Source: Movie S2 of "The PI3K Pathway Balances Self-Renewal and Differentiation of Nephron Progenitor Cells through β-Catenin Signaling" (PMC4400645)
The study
The authors culture embryonic mouse kidneys as whole organs, add small-molecule inhibitors, and test what PI3K signalling does in embryonic nephron progenitor cells, the population that gives rise to all nephrons and surrounds the tips of the branching ureteric bud.

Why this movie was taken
To follow β-catenin pathway activity in living kidneys with and without PI3K inhibition. E12.5 kidneys from TCF/Lef::H2B-GFP reporter mice were filmed. Left panel: control; right panel: 20 µM Ly294002, a PI3K inhibitor. Bright field (grey) is overlaid with GFP (green), a nuclear reporter of β-catenin/TCF/Lef transcriptional activity. The red box marks the region enlarged, GFP only, in the lower-left insert of each panel; the inserts show a single ureteric bud tip and the surrounding nephron progenitor cells. Images every 20 min; caption says 49 hr, printed clock runs 0 to 2880 min. Scale bars 250 µm (main) and 100 µm (insert). The control panel is black in the last frame.

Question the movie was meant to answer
Where and when is the β-catenin reporter active in cultured kidneys, and does inhibiting PI3K affect this or the growth of the kidney?

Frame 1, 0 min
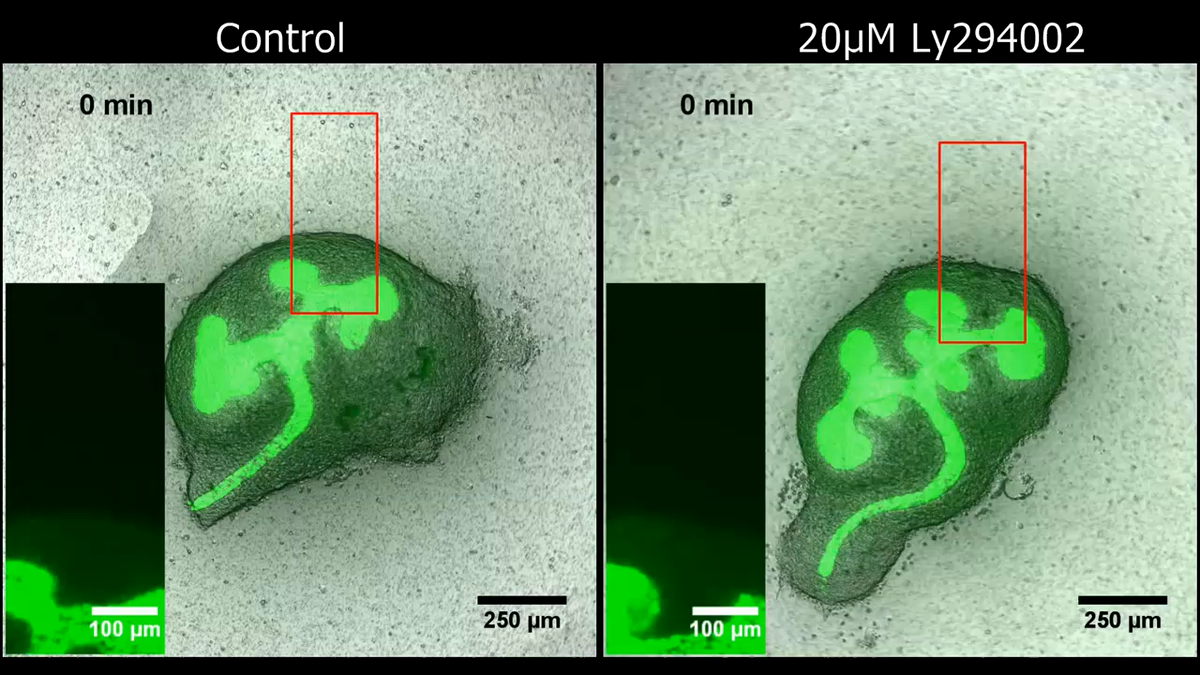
Each explant is an E12.5 kidney built from two interacting tissues: an epithelial ureteric bud, which becomes the collecting ducts and ureter, and the mesenchyme around it. From other work, nephron progenitors cap the bud tips and secrete GDNF, which activates Ret in the tip cells and drives growth and branching, partly through PI3K. The bud returns Wnt9b, which acts through β-catenin both to maintain progenitors and, where signalling is stronger, to start their conversion into nephrons. Blocking PI3K could therefore hit the bud, the progenitors or both.

At the start, the TCF/Lef reporter is strong throughout the bud epithelium, from the swollen tips down to the ureteric stalk, so β-catenin-driven transcription is, or recently was, active along the whole tree; H2B-GFP is stable and outlasts the signal that made it. The mesenchyme, including the progenitor zone capping the tips, is nearly dark, with only a faint haze that may be glow from the bright bud. Weak progenitor activity could be hidden at this display setting, and no separate reporter-positive nephron structures stand out. Both buds have branched a few times into a handful of tips, the treated one appearing slightly more lobed, so later growth should be judged against each kidney's own start.

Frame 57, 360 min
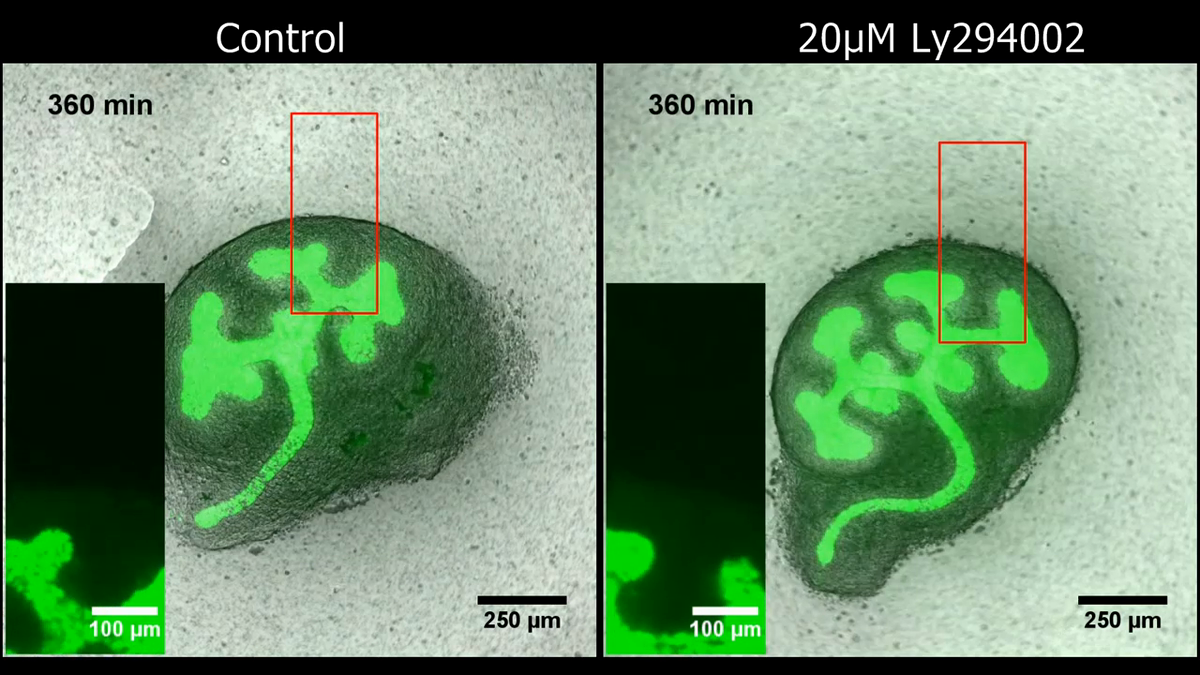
Both ureteric buds keep branching, so six hours of PI3K inhibition has not stopped tip morphogenesis. In the control, the upper tip pushes outward and widens into two lobes, while clefts deepen between neighbouring tips. In the treated kidney, the rounded tip nearest the ureter side flattens by about 160 min and then forms two corners, the upper tip broadens, and short lobes become distinct along the inner branches. Some of these lobes may simply be coming into view as the explant flattens on its support, which would also enlarge its outline without much tissue growth.

The early branching probably draws on Ret signalling already under way, on pathways other than PI3K, or on reshaping of existing tip cells; incomplete inhibition is also possible. The reporter stays strong in both epithelia, but stable H2B-GFP could mask an early fall in β-catenin activity. The surrounding progenitor zones remain nearly dark in both inserts, with no clear drug-induced gain.

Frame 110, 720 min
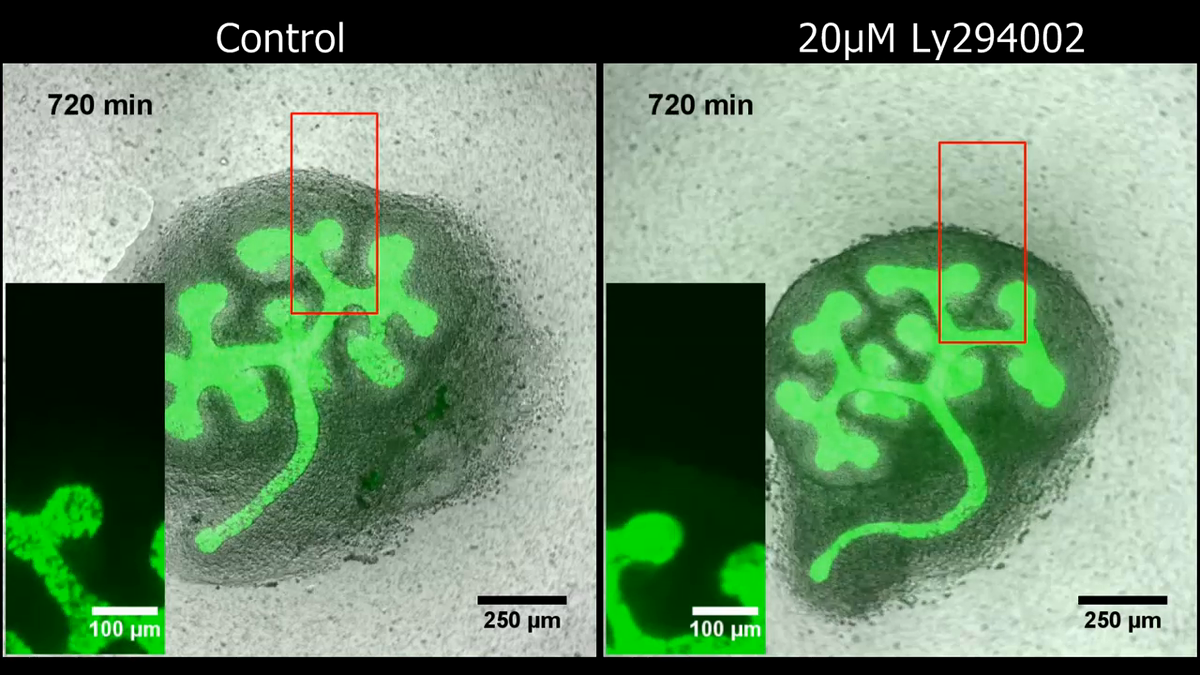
Both ureteric trees keep remodelling, but the kidneys begin to diverge. In the control, bulky tips resolve into rounded ampullae on narrower stalks: the upper branch's two lobes separate, and the ureter-side branch gains deeper clefts. Under PI3K inhibition the broad upper tip also becomes two tips, and the outer lower tip lengthens, so bifurcation still occurs after 12 hours of drug, although the inner lobes change little. The visible bud area grows by about a third in the control and about a sixth in the treated kidney, a first hint of slower bud growth.

The control explant's sharp border dissolves, mostly after about 520 min, as peripheral mesenchyme spreads into a thinner sheet. The treated explant spreads mainly on one side and keeps more of its compact rim. PI3K often supports cell spreading, but uneven attachment could do the same, so the explant outline is a poor measure of growth.

The control inset now shows a clearly speckled epithelium, with bright nuclei among dim gaps, while the treated boxed tip stays uniform. The neighbouring treated branch in the same inset is speckled too, so this is not a simple drug effect: tips lying flat in focus probably resolve into nuclei first, although H2B-GFP dilution or uneven β-catenin activity could add to it. The progenitor zones show only a smooth haze in both.

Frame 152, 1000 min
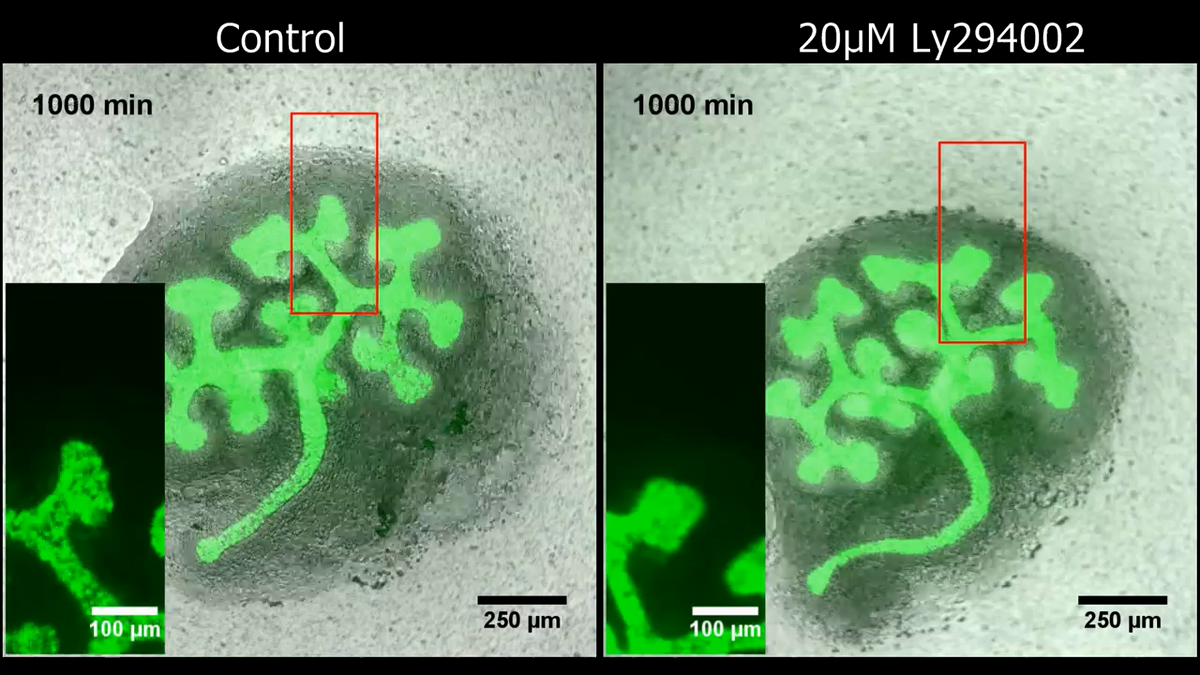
The treated kidney now goes through changes the control began earlier: its compact rim loosens, its mesenchyme spreads, and its boxed tip turns from a smooth, bright bulb into a faintly mottled one from about 880 min, still far less speckled than the control tip. Because the mottling accompanies spreading, thinning tissue that lets individual nuclei be resolved, flattening is the likelier cause, although H2B-GFP dilution or uneven β-catenin activity remains possible.

Both buds keep branching. Control tips lengthen on narrower stalks and broaden into flat-ended ampullae, the shape that usually precedes bifurcation. The treated boxed tip squares off and the outer lower tip widens into lobes, so tip cells still reshape after almost 17 hours of drug. The visible bud area gains about 20% in the control and 11% in the treated kidney. Inhibition therefore seems to slow bud growth rather than block remodelling, though one kidney per condition cannot exclude uneven attachment.

Faint rounded borders begin to appear in the crooks beneath some tips in both kidneys, where mesenchyme normally condenses into nephrons. The progenitor zones beyond the tips show only a smooth haze.

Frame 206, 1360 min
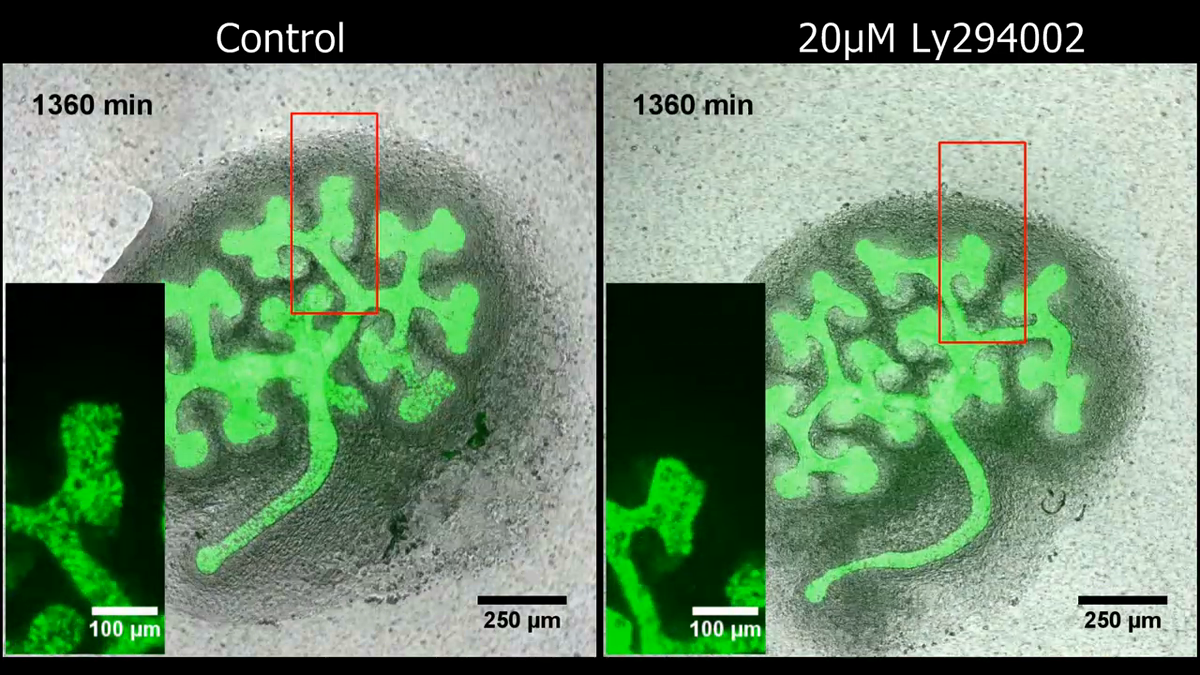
Tip cells in both kidneys complete another round of branching, so bifurcation still occurs after almost 23 hours of PI3K inhibition. In the control, the upper branch's broad left ampulla divides into two tips, the outer right ampulla widens into two corners, and the boxed tip lengthens, then becomes blunt after about 1160 min. In the treated kidney, the boxed tip's squared corners become two diverging lobes, mostly after 1240 min, and the outer branch extends at both ends. The treated branches lengthen but thin, from about 67 to 56 µm in median width, so the visible bud area stays near 0.29 mm² while the control's grows by about 14%. Treated tip cells are probably shared out among more branches without enough new ones being added.

Nephron formation becomes visible in both kidneys: rounded aggregates fill crooks beneath tips, including beneath both boxed branches. They carry weak reporter, far below the bud, in the treated aggregate from about 1040 min and in the control body beside the boxed stalk by the end. β-catenin activity normally accompanies nephron induction (PMC7924951).

From about 1280 min a weak haze also gathers in the mesenchyme on the outer flank of the treated boxed tip, about twice the signal at the same distance from the control tip. It lies where progenitors should be, but could still be glow from the adjacent branches.

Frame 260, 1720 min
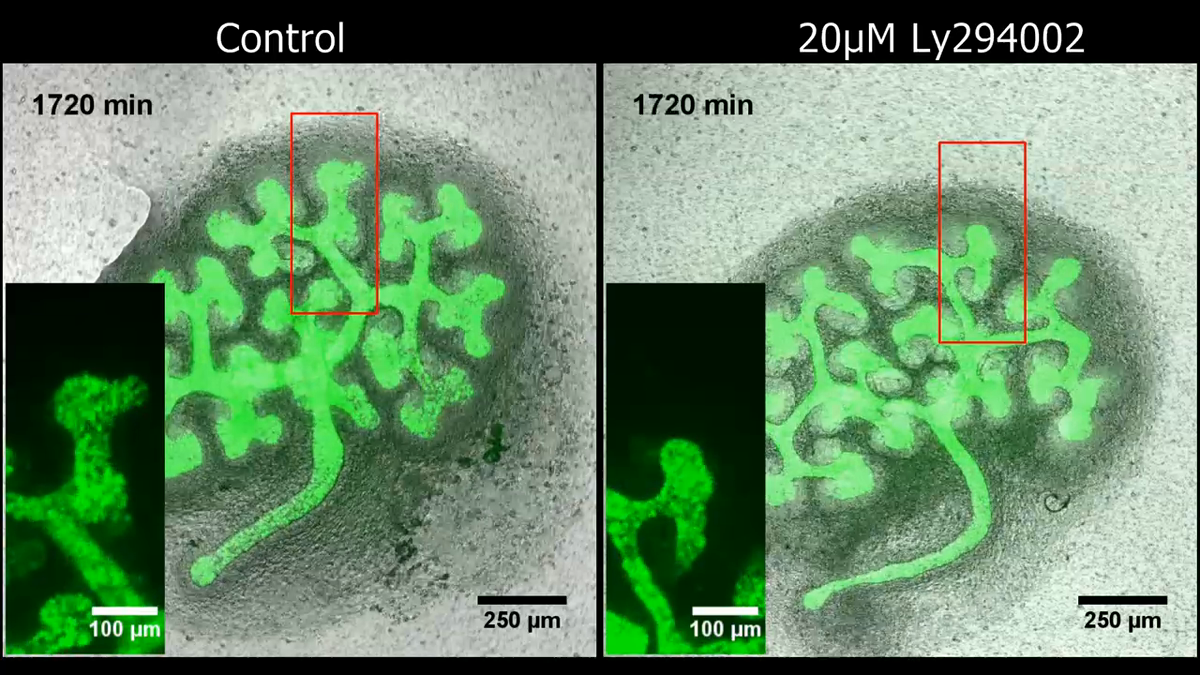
The kidneys now part ways in both tissues. Control tip cells complete another bifurcation: the boxed ampulla's blunt end flares into two corners by about 1480 min, then becomes a T with one lobe reaching further; the neighbouring upper tips separate and the outer right ampulla splits, and the visible bud area grows by about a quarter. Under PI3K inhibition, the boxed tip's outer lobe rounds into a small bulb and its sister lobe bends back around a nephron aggregate, but neither clearly divides again, and bud area stays flat. Weaker Ret–PI3K output could leave too few tip cells to widen an ampulla.

Bodies in the crooks beneath tips now have sharp, oval borders in both kidneys, most clearly under the control's upper-left branch. They are probably aggregates becoming epithelial vesicles, and they carry weak reporter.

In the treated kidney only, pale thickenings also gather on the outer side of several tips, in the progenitor position. Beside the boxed tip the weak reporter there persists at roughly three times the signal around the control T. This probably marks progenitors switching on β-catenin and condensing outside the normal crook position, as happens elsewhere when β-catenin is forced on (PMC7924951), although no progenitor marker is shown.

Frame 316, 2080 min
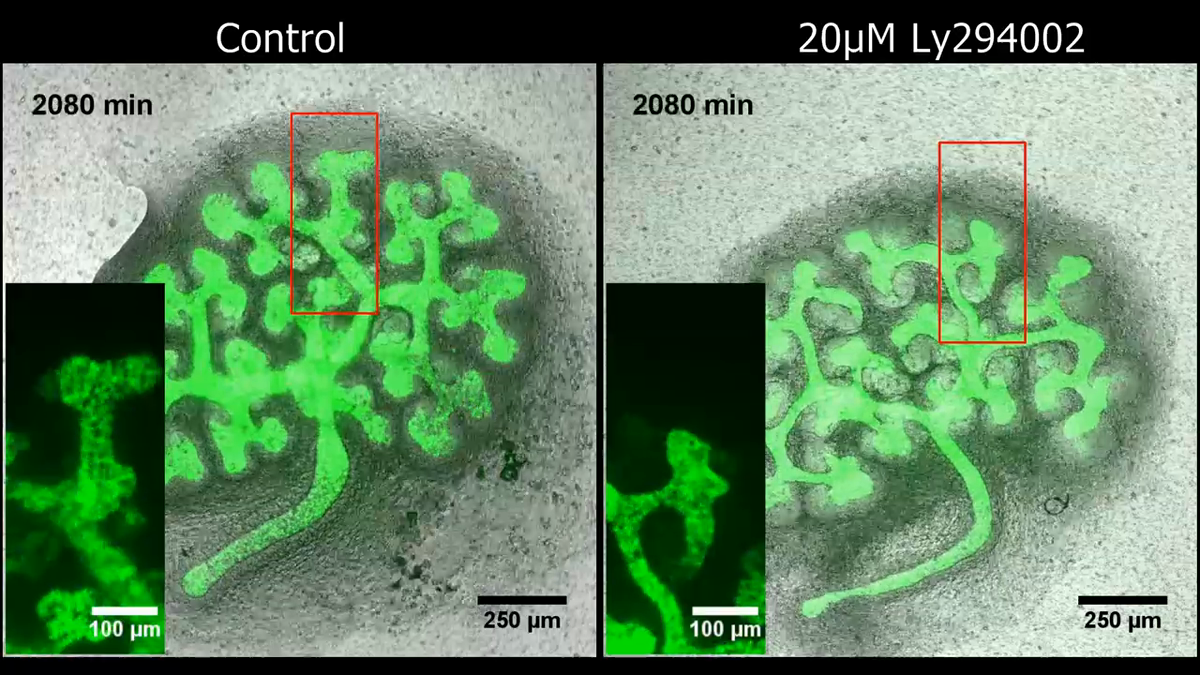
Nephron formation is now the clearest change, and under PI3K inhibition it spreads outside the tree. In both kidneys rounded, sharp-edged bodies fill the crooks between branches, including one beside the control's inner right branch and several along the treated tree; these are probably renal vesicles or slightly later stages. In the treated kidney, pale rounded masses also form beyond the outer tips, where progenitors should remain. They contain granular reporter: separate spots lie some 30–55 µm from the boxed bud between about 1840 and 2080 min, and a patch builds beyond the outer lower tip from about 1920 min. The mesenchyme beyond the control's outer tips shows nothing similar. The separation from the bud argues against glow, so progenitors or their early descendants probably activate β-catenin and differentiate in place under the drug.

Control tip cells extend the boxed T's arms and its stalk narrows. Under the drug, the boxed outer lobe broadens from a bulb into an angular head by about 1880 min, and the right upper tip flattens. Treated tips still reshape, but the branches go on thinning and total bud area slips slightly, so remodelling continues without net growth.

Reporter falls in the control's lower right branch, leaving scattered bright nuclei; H2B-GFP dilution, falling β-catenin activity or movement out of focus could each explain this.

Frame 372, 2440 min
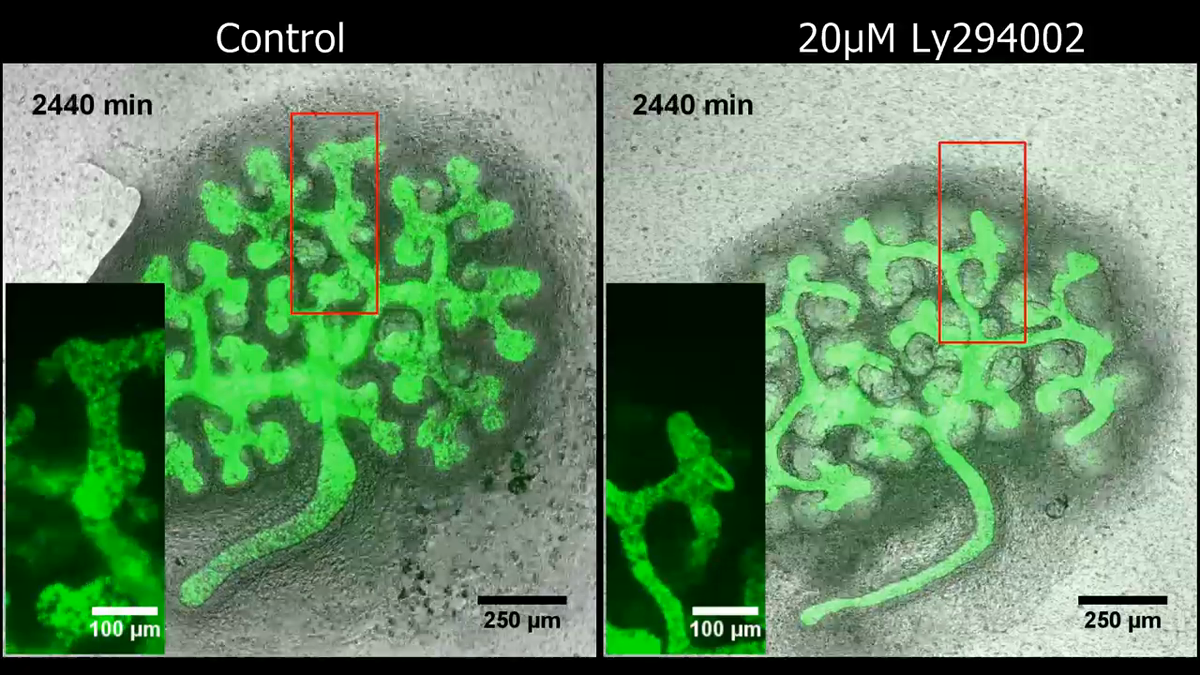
Nephron differentiation advances further under PI3K inhibition while the bud shrinks back to slender branches, about 41 µm in median width against 62 µm in the control. Rounded bodies in the treated crooks enlarge, including a large one inside the upper-right branch, and some now show curved internal borders, probably vesicles lengthening toward comma- or S-shaped stages. The masses beyond the outer tips become discrete rounded bodies along the kidney's rim. Granular reporter remains in the one beyond the outer lower tip, while the signal beside the boxed tip weakens, as if activation were transient. Control bodies also persist and enlarge, but stay in the crooks; some beside the upper tips carry speckled reporter.

In the control, tip cells push the boxed T's arms further apart. The treated boxed tip, instead of widening evenly, grows a narrow finger. From about 2160 min a small reporter-positive loop appears on its outer side around a dark space, perhaps a side lobe opening a lumen. Separately, the inner lobe, curved around the nephron body in the crook, thins and dims toward its end.

The control's lower-right tips are more sharply outlined again, so their earlier dimming was probably partly focus. The drug-associated differences are now twofold: a bud that stopped gaining area, and nephron bodies where progenitors should be.

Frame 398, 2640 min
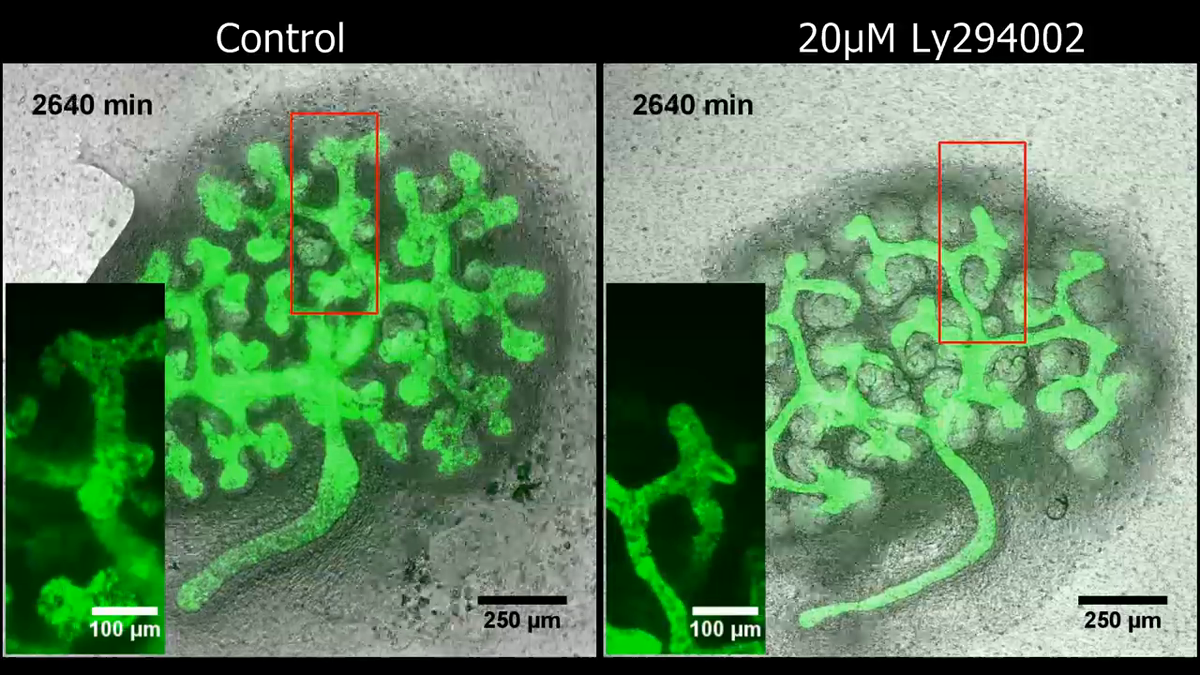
Branching slows to small adjustments in both kidneys, while nephron differentiation continues. Control tip cells keep the boxed T without clearly dividing again, though its shorter arm bends downward, and the control bud still gains a little area. Under PI3K inhibition, the boxed finger stays narrow and gains no new ampulla, so these tip cells have not caught up over this interval. The slowdown in branching affects both explants and may partly reflect limits of long culture.

Nephron bodies in the treated crooks remain large and become more folded inside, as vesicles do when they elongate and segment. A coiled body beside the control's inner right branch also becomes clearer, so this progression is not specific to the drug. The thin reporter-positive loop beside the treated tip persists, making a passing focus effect less likely, but it could still be bud wall or a nephron–bud junction.

The rounded bodies beyond the treated outer tips also persist, in places where the control still shows plain mesenchyme. Only weak signal remains in them, which fits a reporter that accumulated during induction and is no longer being topped up, though thinning tissue also lowers background glow.

